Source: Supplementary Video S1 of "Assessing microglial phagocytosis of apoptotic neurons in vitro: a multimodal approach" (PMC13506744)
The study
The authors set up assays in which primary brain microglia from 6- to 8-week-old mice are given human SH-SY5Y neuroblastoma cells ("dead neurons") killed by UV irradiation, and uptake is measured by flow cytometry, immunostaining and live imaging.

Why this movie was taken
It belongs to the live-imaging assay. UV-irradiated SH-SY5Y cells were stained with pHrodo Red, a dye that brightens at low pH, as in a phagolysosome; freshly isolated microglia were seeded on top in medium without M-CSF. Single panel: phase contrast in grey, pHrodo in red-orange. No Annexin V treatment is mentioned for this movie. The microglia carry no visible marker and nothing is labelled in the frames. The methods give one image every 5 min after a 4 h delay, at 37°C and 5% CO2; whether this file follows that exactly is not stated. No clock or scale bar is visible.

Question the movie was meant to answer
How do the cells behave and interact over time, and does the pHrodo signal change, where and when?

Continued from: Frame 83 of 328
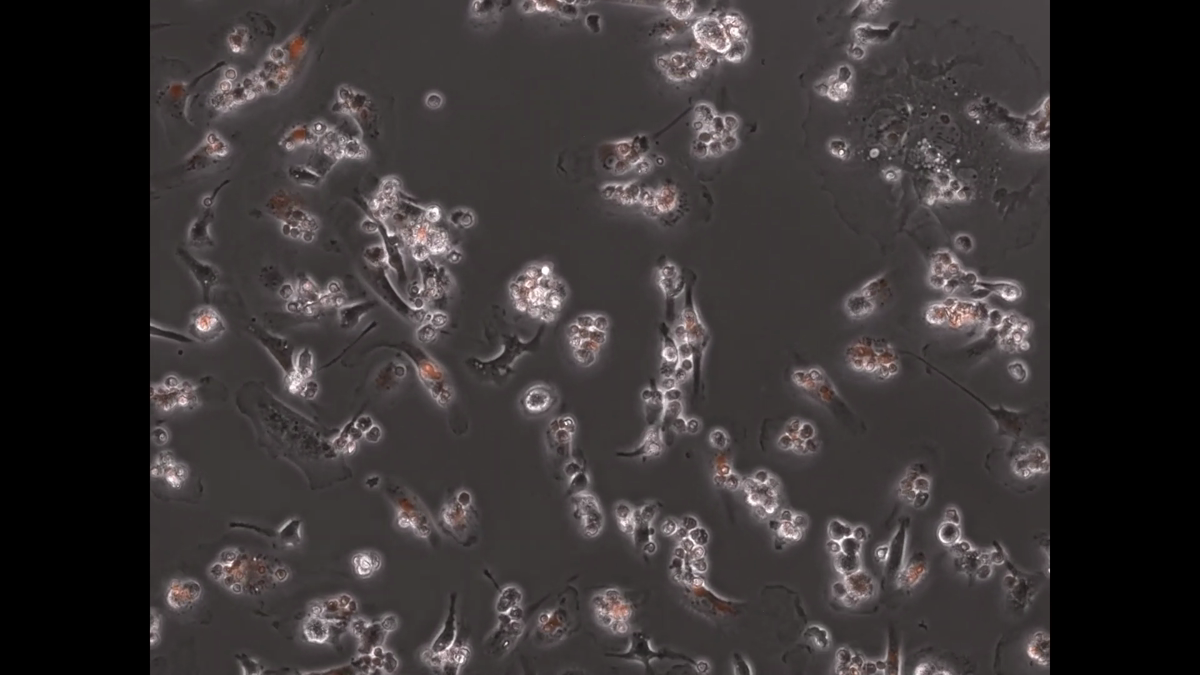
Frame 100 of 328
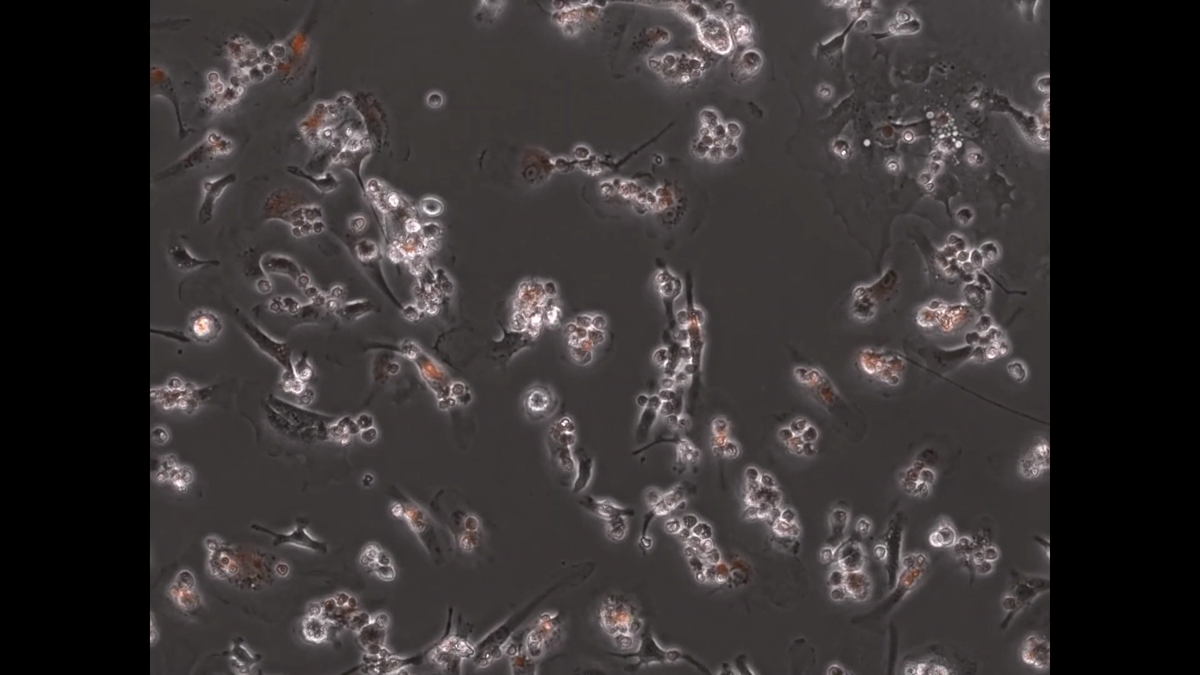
Phagocytes keep making and breaking contacts while total pHrodo stays level, so cell movement now outpaces new acidification. Near the centre, the dark branched cell crawls to the large cluster, then draws in its arms and lies pressed against it. This fits directed search, perhaps guided by nucleotides released from dying cells, but a chance encounter would look the same.

At upper centre, the pHrodo-positive cell pulls away from its neighbours, its signal moving with its body while dim round bodies trail in a string. That supports internalised cargo alongside prey that is only bound. On the right, the migrating cell leaves the field, stretching its thread behind it, while the bodies it left keep their pHrodo signal.

The broad left cell, which had re-spread, narrows again, suggesting repeated cycles of actin-driven spreading and contraction. At upper right, the thin sheet keeps its outer margin extended. Small, dark, angular cells become visible on or around it, and a spindle-shaped cell with a pHrodo-positive body lies across it, so the area is becoming shared by several cells. The refractile droplets collect centrally into fewer, larger ones.

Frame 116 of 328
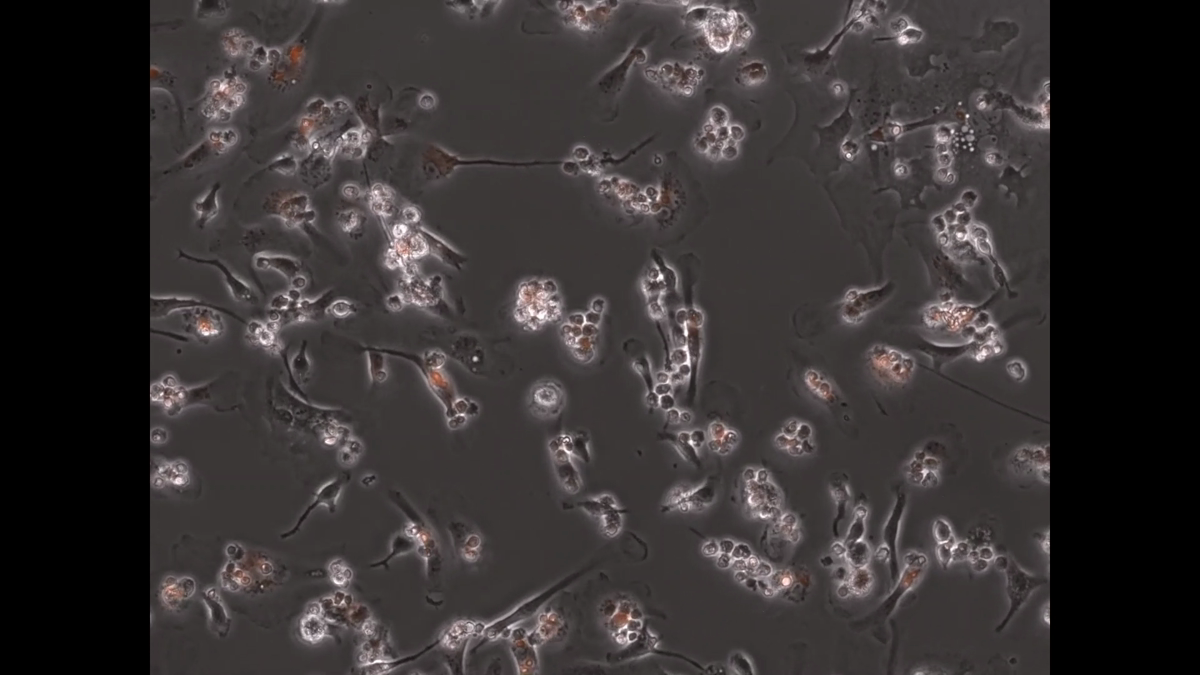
Phagocytes are now shuttling between prey groups, so one corpse cluster can be visited by several cells in turn. The dark granular cell beside the large central cluster crawls away, trails a thin thread, and reaches the pHrodo-bright bipolar cell to its left. At lower left, another dark cell emerges from a compact round clump, leaves the round bodies behind, and meets a pHrodo-positive neighbour. Neither shows clear signal of its own, so visiting prey need not mean acidifying it.

The upper-centre pHrodo-positive cell keeps moving away, drawing out a long, thin process still anchored at the round bodies. Its signal travels with the body, further supporting internalised cargo, while adhesion probably holds the rear as the front advances.

At upper right, the ragged dark patches are individual small cells with angular outlines, moving on or among the large thin sheet, whose nuclei and outer margin persist. The sheet is therefore acting as a surface that smaller, possibly microglial, cells crawl over, rather than breaking up. Overall pHrodo shows no clear rise.

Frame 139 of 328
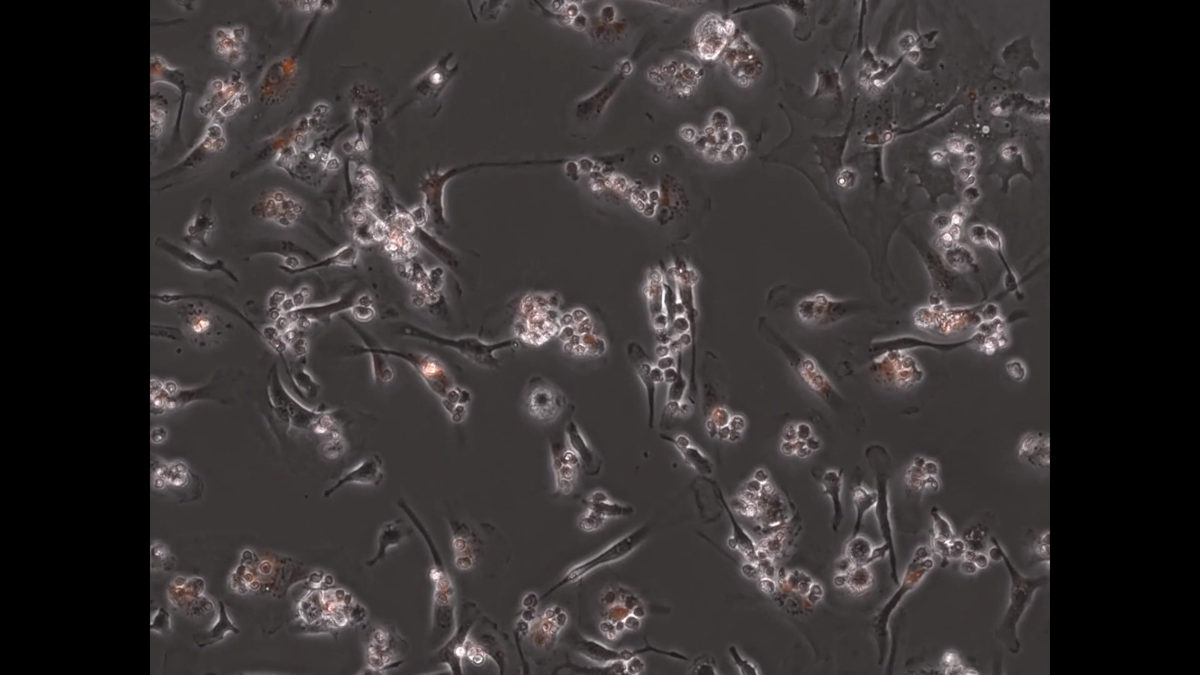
Phagocytes are revisiting prey groups they had left. The dark granular cell that reached the bright bipolar cell flattens, stretches back toward the large central cluster and touches it with a branched tip. This fits renewed attraction to prey, though confined random wandering is possible. It still shows no clear pHrodo, and the small cluster beside the central one closes up against it.

At right, a compact pHrodo-positive cell spreads into a long spindle with signal in its middle, further supporting live phagocytes carrying acidified cargo. The departing cell's long thread loses its hold near the prey-packed band, shortens to a knobbed stub and disappears, as expected when rear adhesions fail and tension pulls the tail in. The upper-centre pHrodo-positive cell remains tethered while its front turns down the upper-left cluster.

The upper-right sheet stays flat as most of its refractile droplets merge and go, leaving release, dispersal or uptake by cells crawling over it as possibilities. The bipolar cell's new glare coincides with a refractile body, so it does not establish further acidification. Total pHrodo stays similar, although the brightest spots shrink by about a third.

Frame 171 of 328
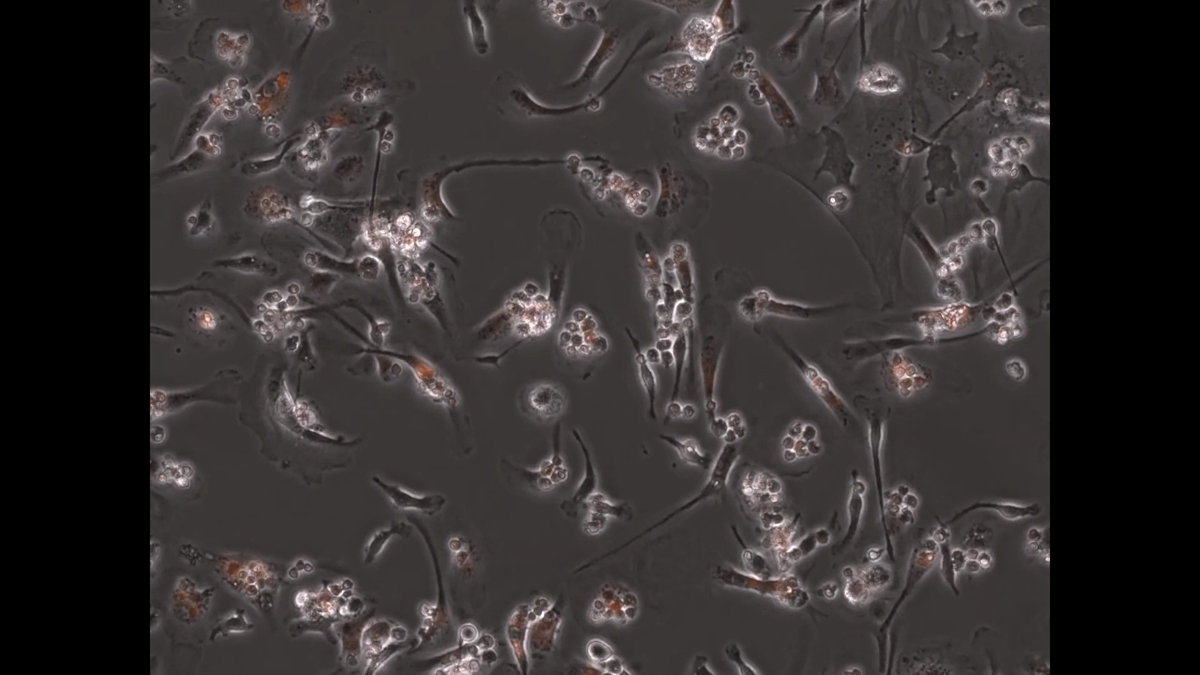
Cells carrying acidified material now draw clear of the prey they were grouped with, and pHrodo goes with them. Right of centre, one stretches upward from a small cluster, its granular signal spread along its body while the dimmer round bodies stay at its base. Similar pHrodo-rich rods extend from the clump at upper centre-right and from the foot of the lower-right prey chain. In the spindle nearby, signal extends into one arm, beyond its round bodies. Total signal rises by about a sixth as this happens. This fits many small phagolysosomes carried along microtubules after prey breaks down, though simple spreading could also have uncovered signal already there.

Recruitment continues: a dark cell crawls in behind a broad leading sheet, stretching a long tail, until it touches the small cluster that the first cell is extending from. The central cluster sends out a fan-tipped cell.

The bipolar cell keeps its pHrodo after the refractile glare goes, so it probably holds acidified cargo. At upper right, the large thin sheet persists with a smooth edge while smaller cells move across it.

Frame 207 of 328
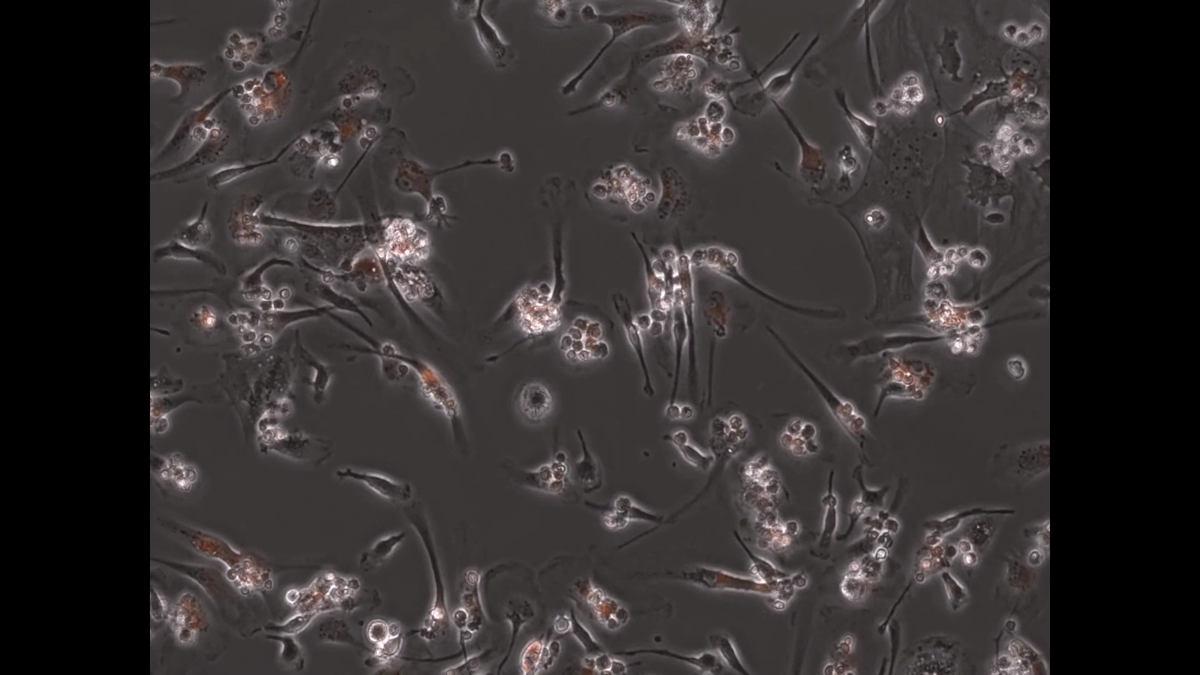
Several phagocytes now fully leave their prey groups carrying acidified material, the clearest evidence yet that pHrodo marks internal cargo rather than corpses beside them. The rod-shaped cell at the upper centre-right clump crawls free, briefly rounds into a granular patch, then re-polarises with a broad front and thin tail; its signal stays in its body. Right of centre, the cell stretching from the small cluster draws its pHrodo-rich body away, leaving the round bodies behind.

Prey can also travel as surface cargo: a fan-fronted cell crosses the gap right of the tall prey chain with dim round bodies on it and reaches the chain. Those bodies may be bound, or enclosed but not yet acidic.

The upper-centre tether loses its anchorage and gradually shortens, consistent with adhesion failure and contractile recoil. The large upper-right sheet now draws in its left margin, the first clear sign of partial retraction. Overall pHrodo shows no clear rise, so existing cargo is mainly being redistributed.

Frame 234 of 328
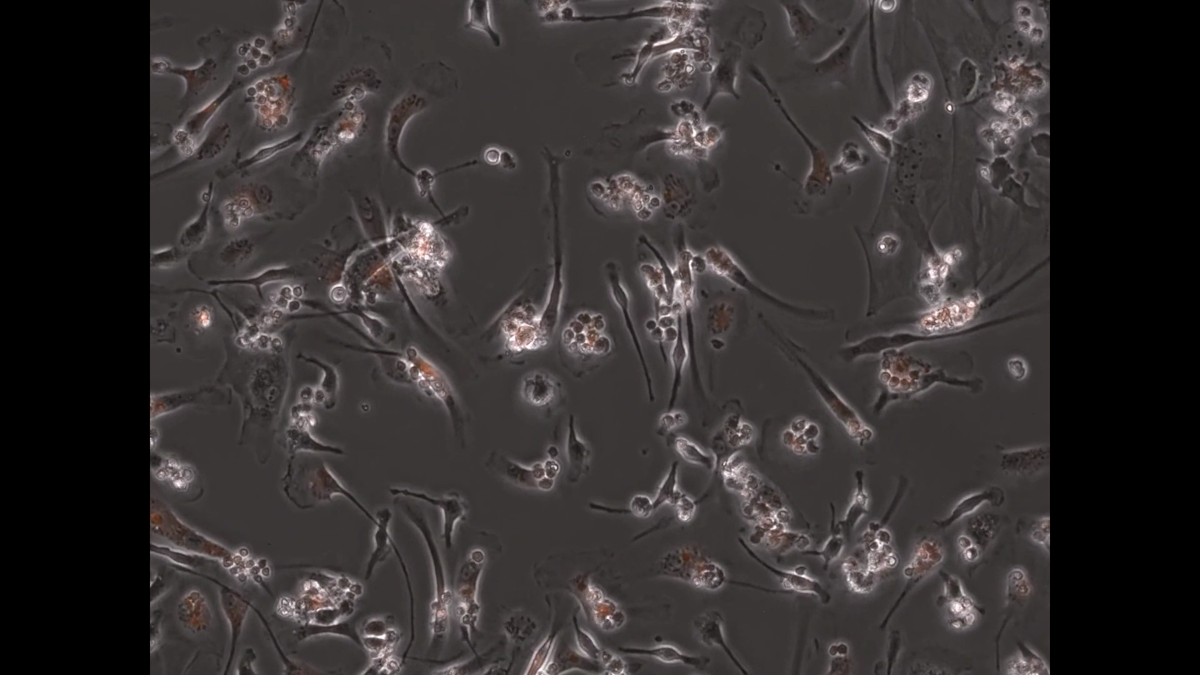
Phagocytes now mostly let go of old contacts and reel in their extensions, while acidified cargo stays with the cell bodies. The broad cell bridging the large upper-left cluster and a granular pHrodo-positive cell releases the far end. It then shortens stepwise into a bent arc against the cluster, so the prey end was the firmer anchorage. Just above, a dark cell's thin process leaves the round bodies, shrinks and vanishes as the cell becomes a compact patch, consistent with adhesion loss followed by actomyosin retraction.

Others repolarise with their cargo. The pHrodo-rich rod at the lower prey chain backs away and broadens into a granular cell, leaving a thin tail at the chain. On the right, a dark arm without signal of its own extends from a group of distinct pHrodo-positive round bodies; it could be their host or a neighbour leaving them. At lower left, a pHrodo-positive cell emerges from the bottom group behind a broad front, trailing a long thread.

A refractile body lands abruptly beside a process tip, so drift still supplies contacts. Overall pHrodo slips by about a tenth, an early sign that loss of signal is overtaking new acidification.

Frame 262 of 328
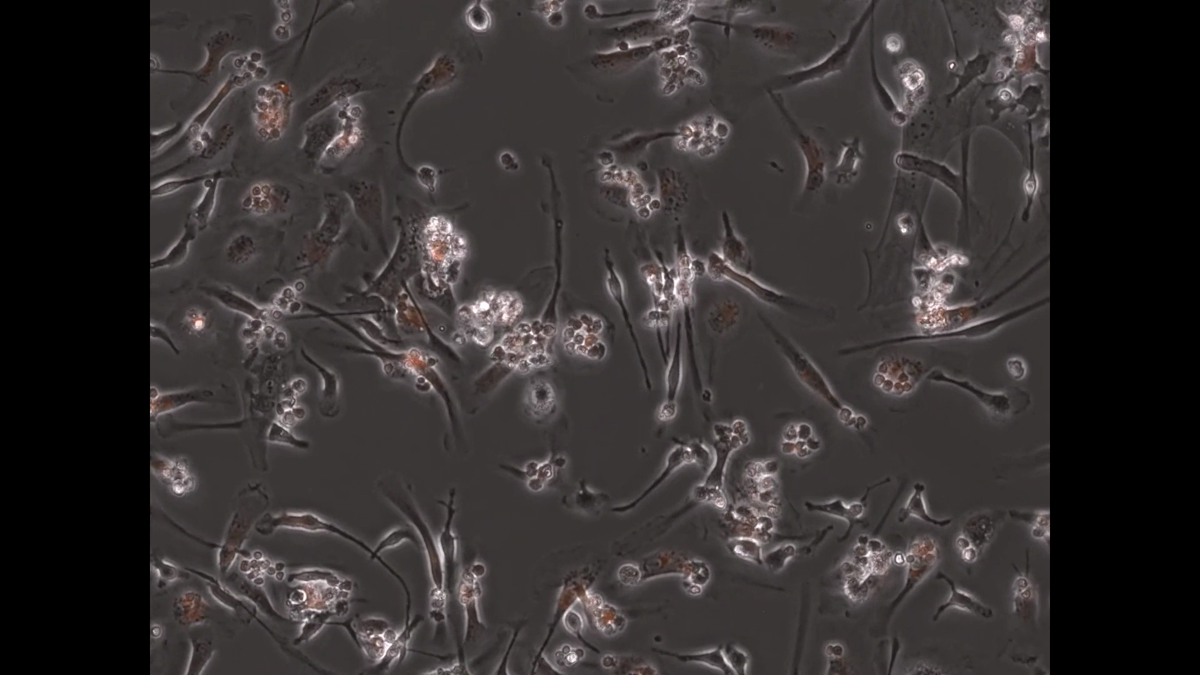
Prey now changes hands between cells, and most of it does so without acidifying. Below the tall prey chain, a slender cell lets go of its round bodies and pulls away, then a neighbour stretches down until it touches them. The bodies stay dim, so they were probably bound rather than enclosed.

On the right, the dark arm lengthens into a fan-tipped cell joined to the pHrodo-positive bodies only by a thin stalk, so it is probably a neighbour and not their host. A very thin veil spreads around the bodies at times, which suggests that another, mostly hidden phagocyte holds them.

Internalised cargo still follows its host: the upper-left cell that had been tethered at upper centre advances with pHrodo in its body and draws out a long, curved, anchored tail. The central clump loosens into separate bodies, then a refractile aggregate lands abruptly beside it, probably drifting in. Overall pHrodo falls by about another tenth. Microglia fed pHrodo-labelled corpses also lost signal over hours in other work, attributed to complete digestion (PMC11024195); digestion, bleaching or dilution could act here.

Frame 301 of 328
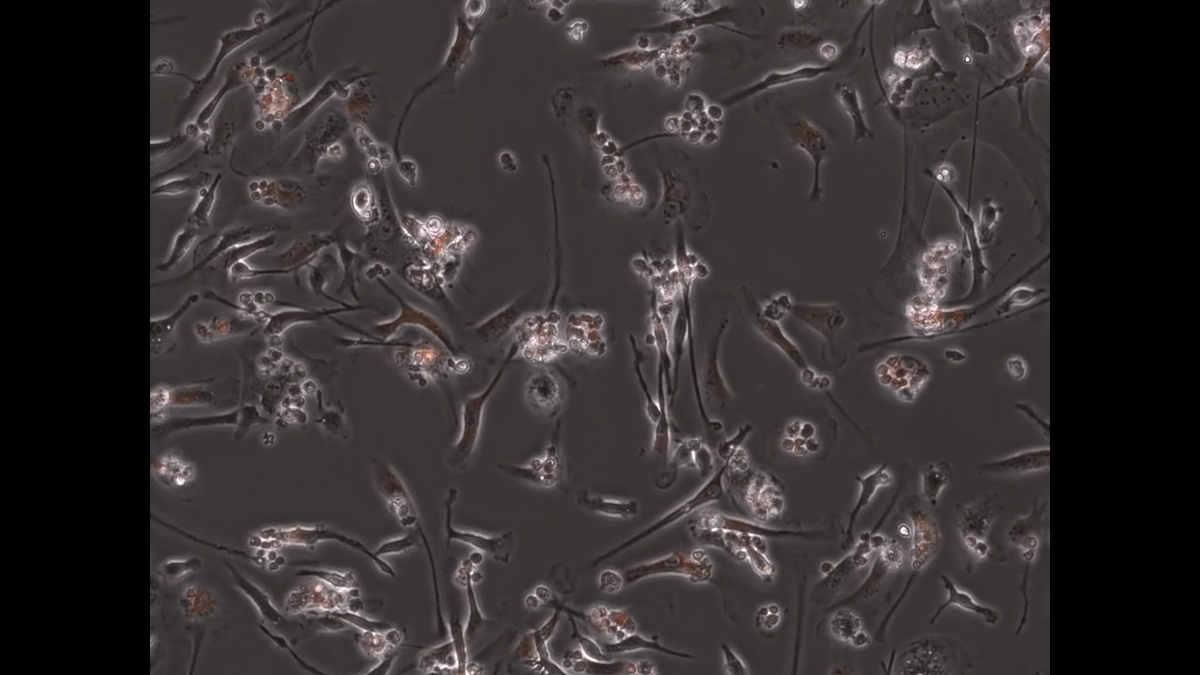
Cells carrying acidified cargo keep polarising and leaving prey while most round bodies stay behind. Below the central cluster, a faintly pHrodo-positive cell stretches away behind a broad, thin front, drawing out a tapered tail still anchored among the bodies. Actin assembly probably advances the front while adhesion holds the rear. Right of the tall prey chain, a granular, pHrodo-positive round patch unfolds into a curved spindle with its signal spread along the body, so it is a living phagocyte rather than a corpse. Another faintly positive cell slides down the chain to a fan-shaped tip.

On the right, the fan-tipped cell breaks its stalk early and crawls off. The pHrodo-positive bodies stay together and bright, strengthening the view that it was a neighbour and not their host, and a row of unlabelled round bodies docks against them.

The refractile aggregate beside the central cluster is gone by the next frame, far too abruptly for digestion, so it drifted off. Overall pHrodo declines by nearly a tenth more before levelling near frame 280, so loss exceeds new acidification while existing cargo is redistributed and diluted.

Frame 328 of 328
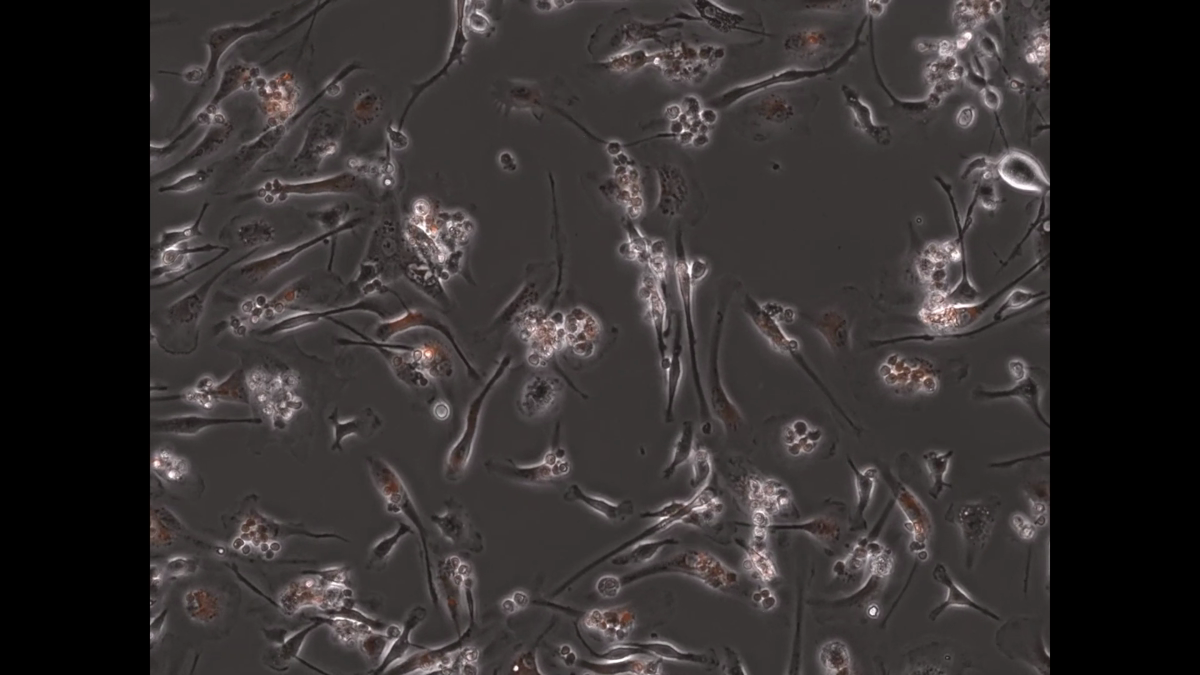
The large, nucleated upper-right sheet finally gives up its spreading: it thins and detaches at its edges, contracts within about four frames from frame 309 into a bright, branched body, and by the end is a smooth, refractile oval with strands beside it. Actomyosin contraction with loss of adhesion would do this. It shows no clear pHrodo, so the rounding is not acidified prey; mitotic rounding, detachment or early death all fit, and the movie ends too soon to decide.

Elsewhere, phagocytes still swap partners. At left, a dark cell leaves a prey clump and becomes a small branched cell as the clump's bodies pack tighter, while a pHrodo-positive cell stretches across to touch it. Just above, another pHrodo-positive cell joins a group of dim round bodies, so cells holding acidified cargo still meet new prey. At centre, the two prey groups close into one.

Many bodies remain dim, and overall pHrodo shows no clear rise. Across the movie, acidification is local and mostly early, followed by long redistribution of cargo and a late loss of about a quarter of the signal, although uptake itself is never directly resolved.

